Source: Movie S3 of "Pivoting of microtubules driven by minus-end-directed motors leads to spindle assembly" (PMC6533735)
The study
The authors cool living Schizosaccharomyces pombe cells in metaphase to about 1 °C to depolymerise the spindle microtubules, rewarm them, and film what microtubules from the two spindle pole bodies do. They combine this with mutants and a physical model.

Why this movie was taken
To follow the kinesin-5 motor Cut7 together with microtubules after rewarming. One cell of strain LW042 is shown as a merged two-colour image: Cut7-3GFP is green; mCherry-tubulin (microtubules) and Sid4-mCherry (spindle pole bodies) are both magenta. The culture had been treated with hydroxyurea to obtain long cells. Each frame is a maximum-intensity projection of 13 optical sections 0.5 µm apart, one image pair every 5 s. The clock is in min:s; 00:00 is when the cold treatment ended and the temperature was raised to 24 °C, and the last frame reads 10:15. The caption gives a 1 µm scale bar; none is visible in the two frames checked. Camera pixel size 168 nm.

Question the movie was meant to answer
Where is Cut7 relative to the microtubules and spindle pole bodies after rewarming, and does its distribution change over time?

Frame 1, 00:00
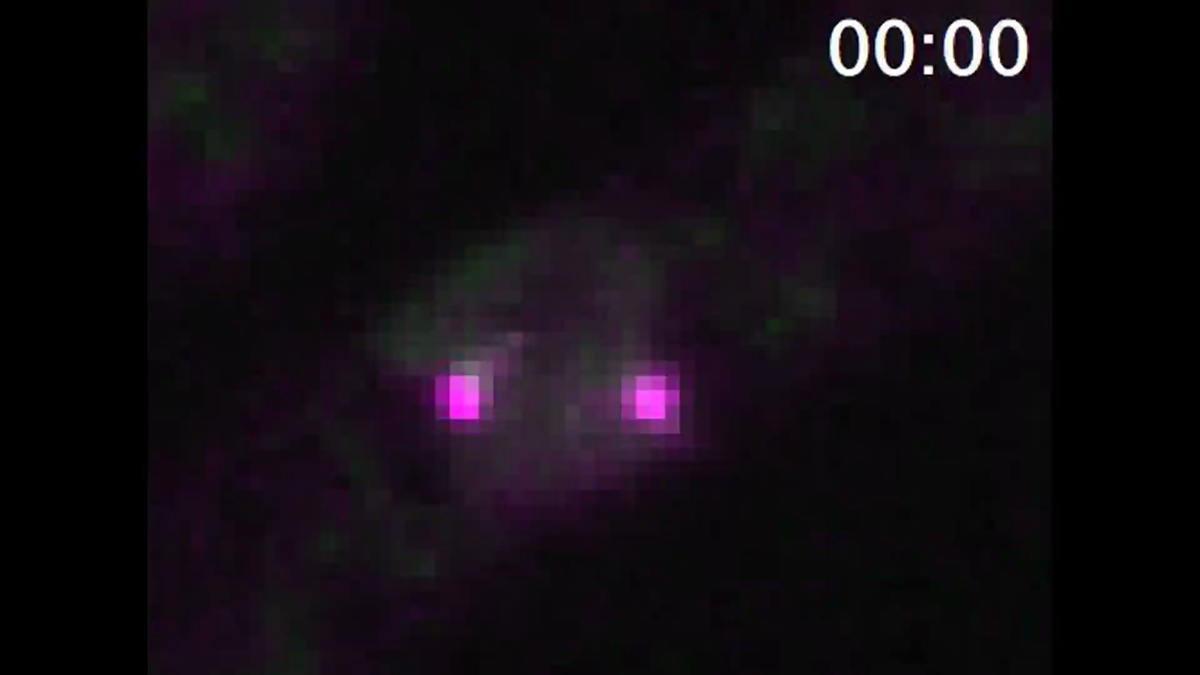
Fission yeast divides its nucleus inside an intact envelope, and two spindle pole bodies set in that envelope nucleate microtubules into the nucleoplasm, minus ends at the poles and plus ends outward. In a normal spindle, microtubules from opposite poles overlap antiparallel. Cut7, a four-headed kinesin-5, crosslinks them and slides the poles apart. Work with purified Cut7 shows it can walk toward either end, so its position on a microtubule is not obvious in advance. Cold has removed the spindle, and rewarming lets each pole regrow microtubules, so the experiment can ask where Cut7 binds and whether the two sets find each other and rebuild a bundle.

At the moment of warming the spindle is essentially gone: the two poles, marked by Sid4, sit about 2.2 µm apart with no microtubule bundle between them. Their separation probably persists from the earlier metaphase spindle. One pole carries a faint short stub pointing obliquely into the nucleus, either a cold-resistant remnant or a first new microtubule. Unpolymerised tubulin and Cut7 form a weak haze, probably filling the nucleus. Cut7 has little structure to bind, yet it is already slightly enriched beside both poles, a little more at the pole bearing the stub, so some binding sites probably survive the cold or appear at once.

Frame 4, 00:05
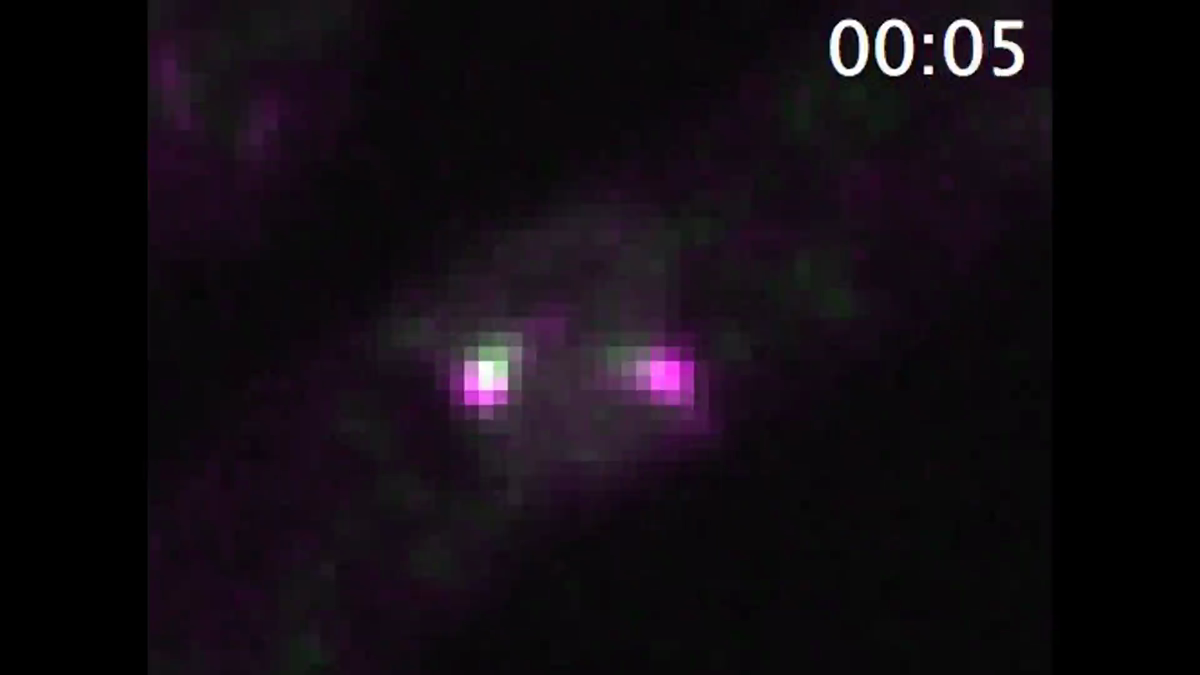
Cut7 is gathering at both poles within the first five seconds of warming, before any bundle links them. At the pole with the stub, Cut7 now overlaps the Sid4 signal and extends just inside it; at the other pole, a weaker Cut7 patch lies on the side facing its partner. Both poles shifted together between frames, so movement between the two colour exposures could add to the offset, but the patches' opposite inward displacements argue that Cut7 really is on the nuclear side.

Cut7 is probably binding short new microtubules near their minus ends. Diffusion across so small a nucleus takes about a second, so capture from the soluble pool could explain this speed; minus-end-directed walking may contribute, but no moving Cut7 is resolved. A faint tubulin patch still lies obliquely about 0.9 µm from the first pole, so the stub has not clearly lengthened. Pole separation is essentially unchanged, as expected without an antiparallel overlap to push on.

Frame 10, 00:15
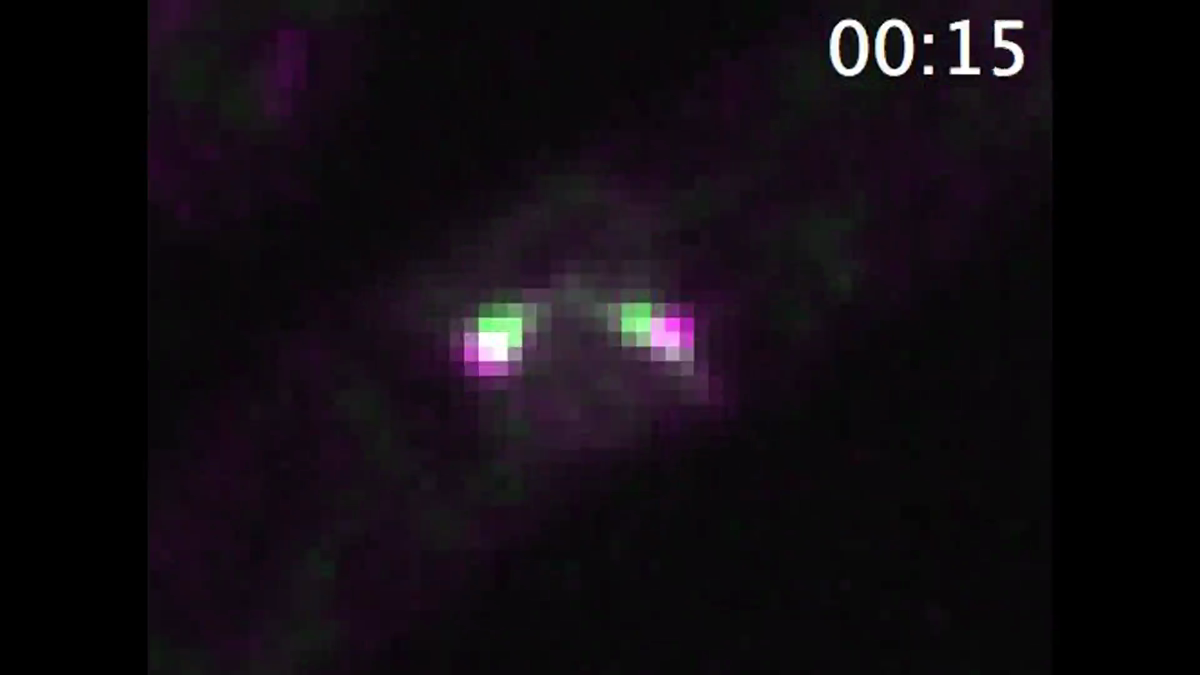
Cut7 keeps accumulating on the nuclear side of both poles, and the pole that lagged earlier has nearly caught up. The Cut7 patches are centred about 0.2 µm inside their Sid4 signals. Shared movement of the poles between colour exposures could add to the common sideways offset, but not to the opposing inward ones.

Microtubules probably now grow from both poles. At 00:10 faint tubulin reached roughly 0.9 µm from the second pole, beyond its Cut7 patch. That suggests Cut7 is concentrated toward the pole-proximal, minus-end part rather than at the tip. Preferential capture there, minus-end-directed walking, or several short microtubules near the pole could all produce this. The second pole also carries a short, faint extension, labelled for both tubulin and Cut7, on the side facing away from its partner. It is probably a microtubule growing in an unproductive direction along the edge of the nucleus, so growth is not aimed at the other pole.

By 00:15 a weak arch of tubulin and Cut7 spans the gap, bowed about 0.4-0.5 µm away from the pole-to-pole axis, as expected if obliquely growing microtubules converge. It is only a hint: in a projection they may cross without touching. Pole separation is about 2.1 µm, slightly less than at warming, so there is no sign yet of outward sliding.

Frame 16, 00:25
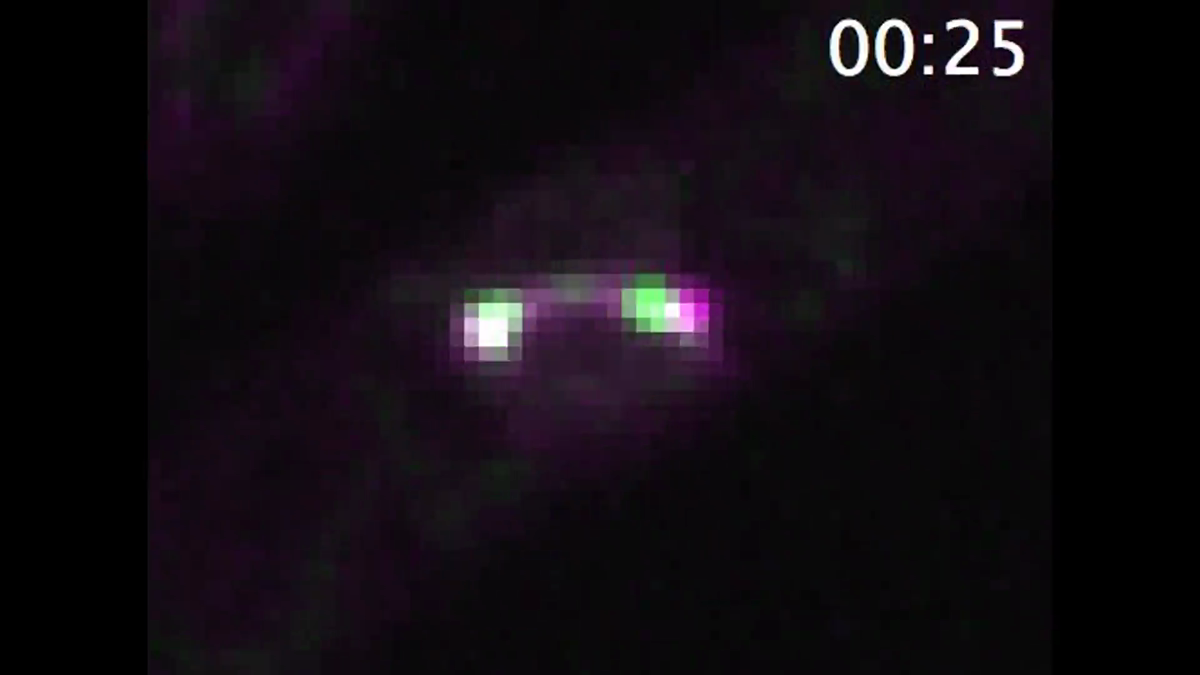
Microtubules from the two poles have probably now met. The faint arch has become a continuous tubulin strand by 00:20 and persists at 00:25, so the earlier hint is strengthened. If each pole supplies about half, growth is roughly 3 µm/min. The strand also bows less, its midpoint dropping from about 0.4-0.5 to 0.3 µm off the pole-to-pole axis. Microtubules pivoting about their poles and being captured into alignment would do this, though a projection cannot prove contact. The second pole still carries its faint outward extension, so not every microtubule has been gathered into the strand.

Most Cut7 stays at the poles, with only a weak patch midway along the strand. That patch could mark Cut7 crosslinking a new antiparallel overlap, but is too faint to tell. Cut7 now lies almost over Sid4 at one pole yet is centred about 0.3 µm inside the other. Movement between colour exposures could produce that asymmetry, so it need not mean relocation.

Pole separation rises from about 2.1 to 2.3 µm in these ten seconds. That coincides with the strand becoming continuous and would fit the start of outward sliding, but the gain is near the limit of what can be resolved.

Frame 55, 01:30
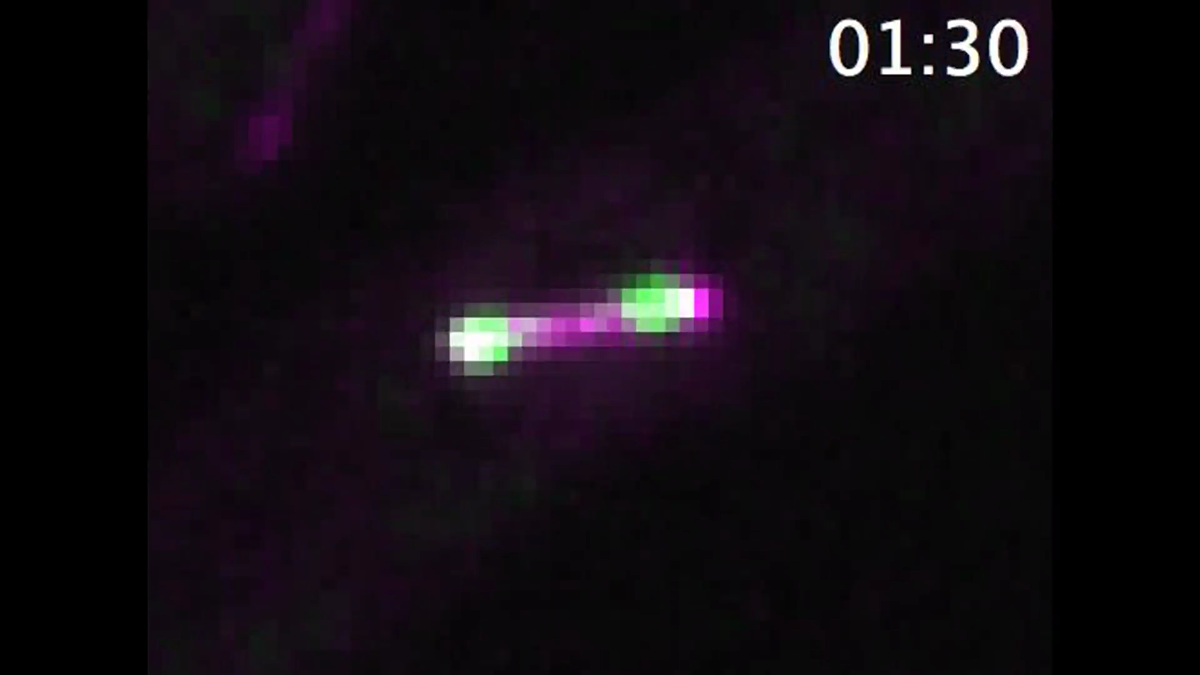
The two poles have rebuilt a bundle between them. The bowed strand straightens by about 00:35-00:40, then its tubulin signal brightens, probably as microtubules elongate, are added and are zippered together by crosslinkers. A separate faint tubulin projection leaves one pole at a steep angle to the bundle from about 00:30. It reaches across the nucleus for more than 1 µm, carries weak Cut7 from 00:45, and is gone only by 01:25. It is probably a microtubule that explored another direction before shrinking or pivoting into the bundle, so bundling continues after the first connection.

Pole separation grows quickly from about 2.3 to 2.7 µm by 01:00, at 0.6-0.7 µm/min, then slows and is still near 2.7 µm at 01:30, while the bundle tilts as a unit. That fits a burst of antiparallel sliding opposed later by inward forces, though straightening could contribute early.

Cut7 has not stayed in the middle. The central patch of 00:25 brightened at 00:30-00:40 and then faded by 00:45, just as the strand straightened. It may have marked a transient overlap, but Cut7 did not build up there. Cut7 stays concentrated near both poles, with a weaker extension along the bundle, consistent with minus-end retention. Sliding could still come from sparse central Cut7, other crosslinkers, or overlaps reaching near the poles.

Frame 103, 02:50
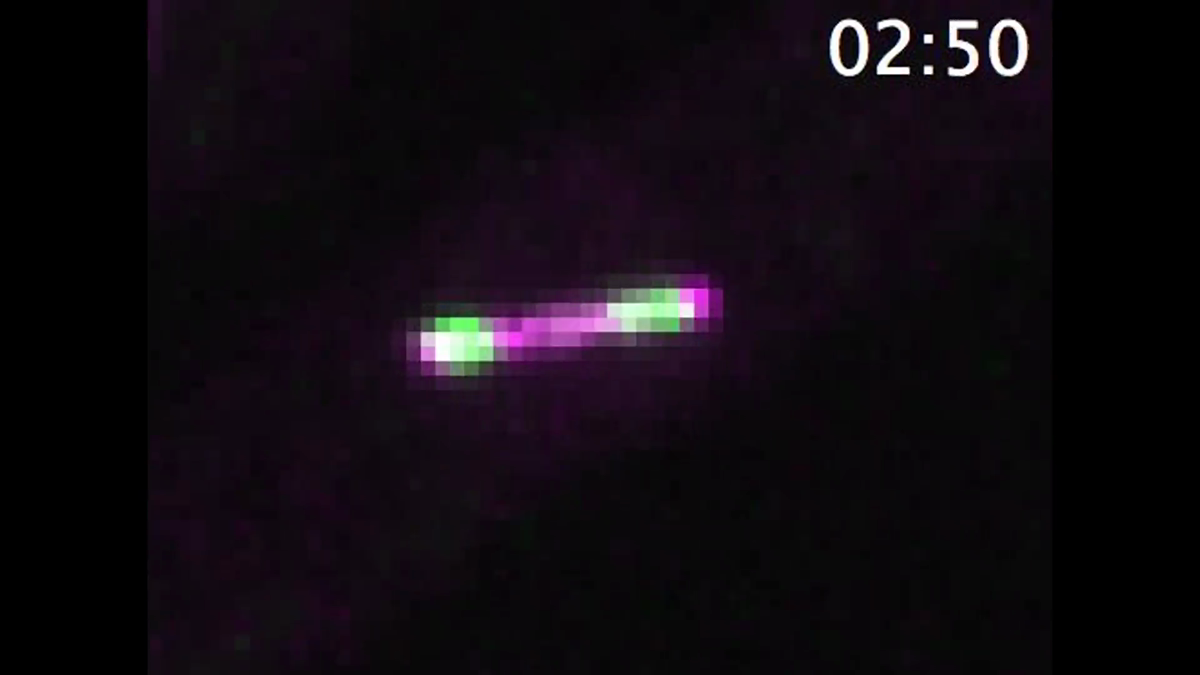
The rebuilt spindle is lengthening slowly and steadily. The poles move from about 2.75 to nearly 3.2 µm apart over this interval, close to 0.3 µm/min, with no clear step or stop. Because the bundle was already straight, antiparallel sliding is now the likelier explanation. Tilting into the focal plane could still contribute. The bundle keeps a continuous tubulin signal as it lengthens, so its microtubules have probably grown or begun with enough overlap to remain crosslinked.

Cut7 remains in two pole-proximal pools, and both are stretching inward with the spindle. Their inner edges advance from about 0.6 and 0.85 µm to 0.7 and 1.1 µm from the poles. The pool that earlier lay almost over Sid4 has shifted inward until its centre is about 0.3 µm from the pole, so most of the early asymmetry between the poles has gone; a fixed colour misalignment cannot explain such a change. New binding sites on pole-proximal microtubules, or some outward walking, could spread the motors. The middle gains no lasting Cut7 focus. Sliding therefore needs no visible central accumulation, though sparse motors there may suffice.

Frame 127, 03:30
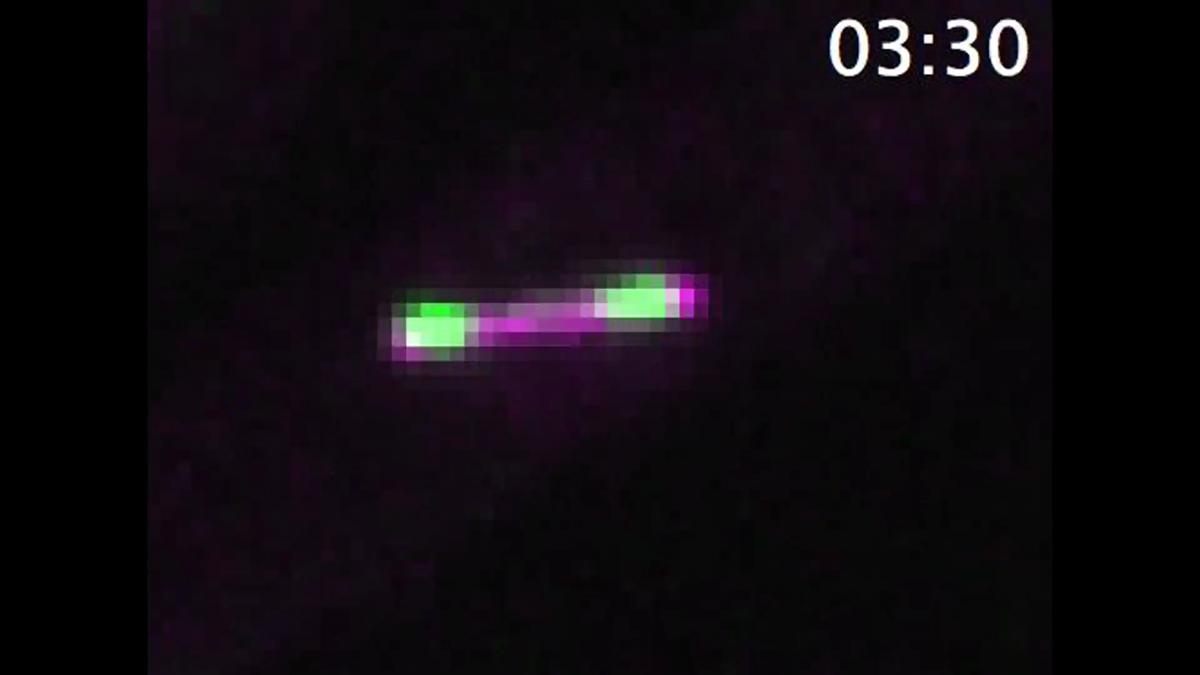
The spindle keeps lengthening, slightly more slowly than before. The poles separate by only about 0.13 µm, to nearly 3.3 µm, while the bundle drifts and tilts as one unit. At roughly 0.2 µm/min, outward sliding still exceeds whatever pulls the poles together, but not by much. Some inward pull could come from kinetochore microtubules, although neither these nor chromosomes can be identified here.

Cut7 remains in two pools just inside Sid4, with no lasting central focus. Binding and unbinding may continue unseen, but on balance the pools hold nearly the same amount of Cut7; their brightest parts are clipped in the display, so small changes there would be hidden. They look more Cut7-rich relative to tubulin by 03:30, largely because the tubulin signal has fallen gradually, by about a seventh since 03:00. Microtubule loss, mCherry bleaching or focus could explain that, so it does not show new Cut7 recruitment. Both pools stay centred on the inner side of their poles.

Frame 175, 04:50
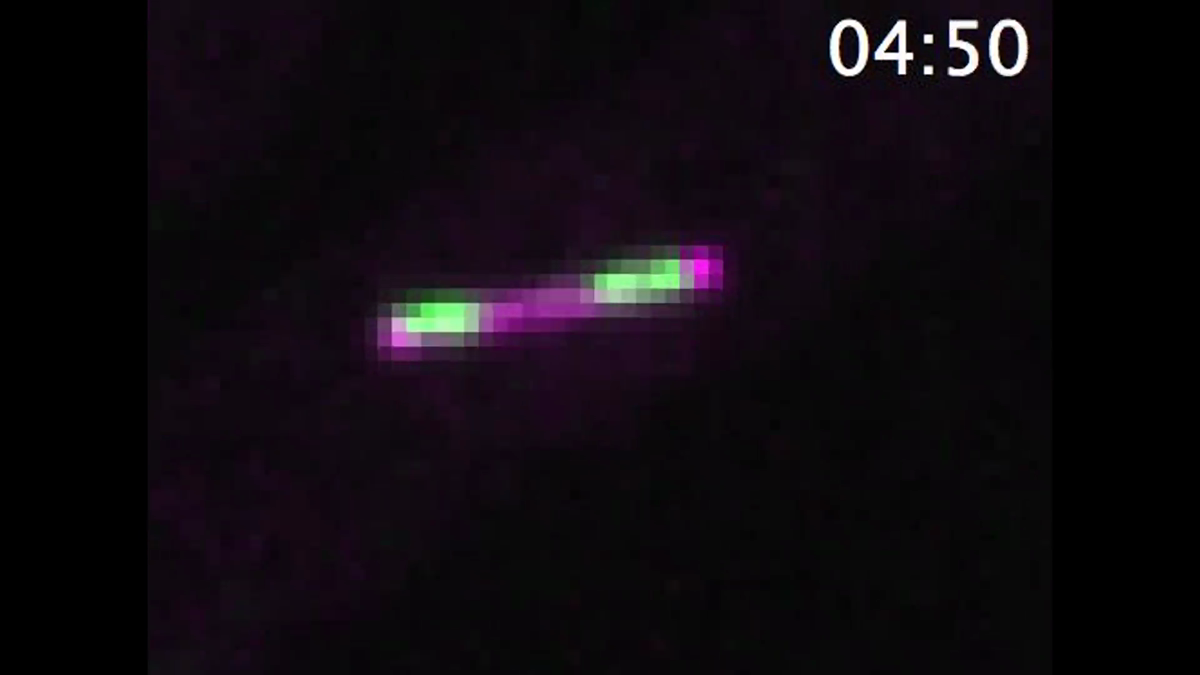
The spindle is elongating steadily. The poles separate by about 0.4 µm over this interval, from 3.3 to 3.7 µm, at close to 0.3 µm/min, while the bundle stays straight. Slow antiparallel sliding with matching plus-end growth would explain it, although tilting into the focal plane could contribute.

Cut7's two pools continue to stretch along the bundle, and no longer look like compact caps. By 04:35-04:50 they reach about 1.0 and 1.3 µm from their poles, and Sid4 stands clear on the outer side at both ends. A fixed colour offset cannot create opposite inward displacements, so this strengthens a nuclear-side location. More binding sites on pole-proximal microtubules, or some plus-end-directed walking, could spread the motors. The centre remains poor in Cut7, so any motors sliding a central overlap there must be sparse.

Tubulin dimmed at 03:30 but brightened again by 03:55, arguing against bleaching or lasting microtubule loss as the main cause.

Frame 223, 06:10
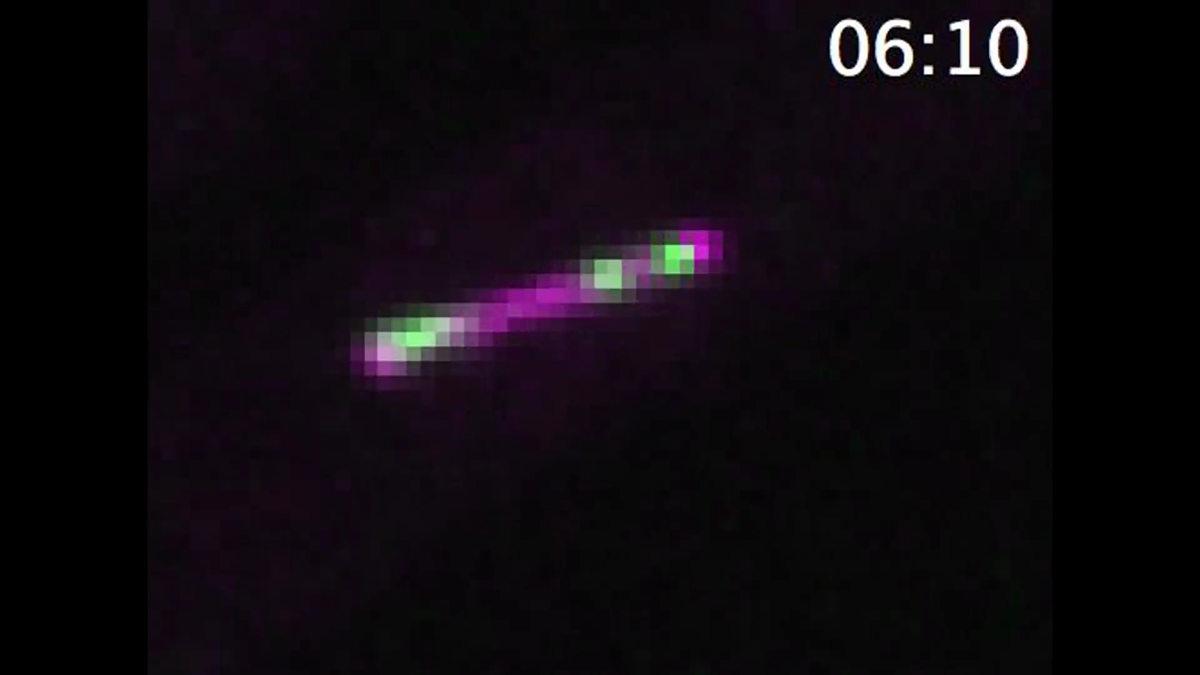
The spindle is slowly elongating while one Cut7 pool breaks into two. The poles barely move until about 05:15, then separate by roughly 0.3 µm to about 4.0 µm, mostly by 06:00. The early lull is short and close to the scatter of the measurement, so over the whole interval the spindle keeps nearly its earlier pace along a straight bundle.

On one half-spindle, Cut7 begins to thin in the middle around 05:30. From 05:40 to 06:10 it forms one focus about 0.4 µm inside Sid4 and another about 1.2 µm from the pole, with tubulin between them. The inner focus barely advances from where the pool's inner part already was, so redistribution or unbinding between them explains the split better than long-distance walking. It could be a motor cluster, or mark the ends of short, possibly kinetochore-attached microtubules; nothing here identifies these.

The other pool stays continuous, tapering inward. Both look weaker, through bleaching, focus or unbinding. The spindle centre remains tubulin-rich but Cut7-poor even as the poles separate.

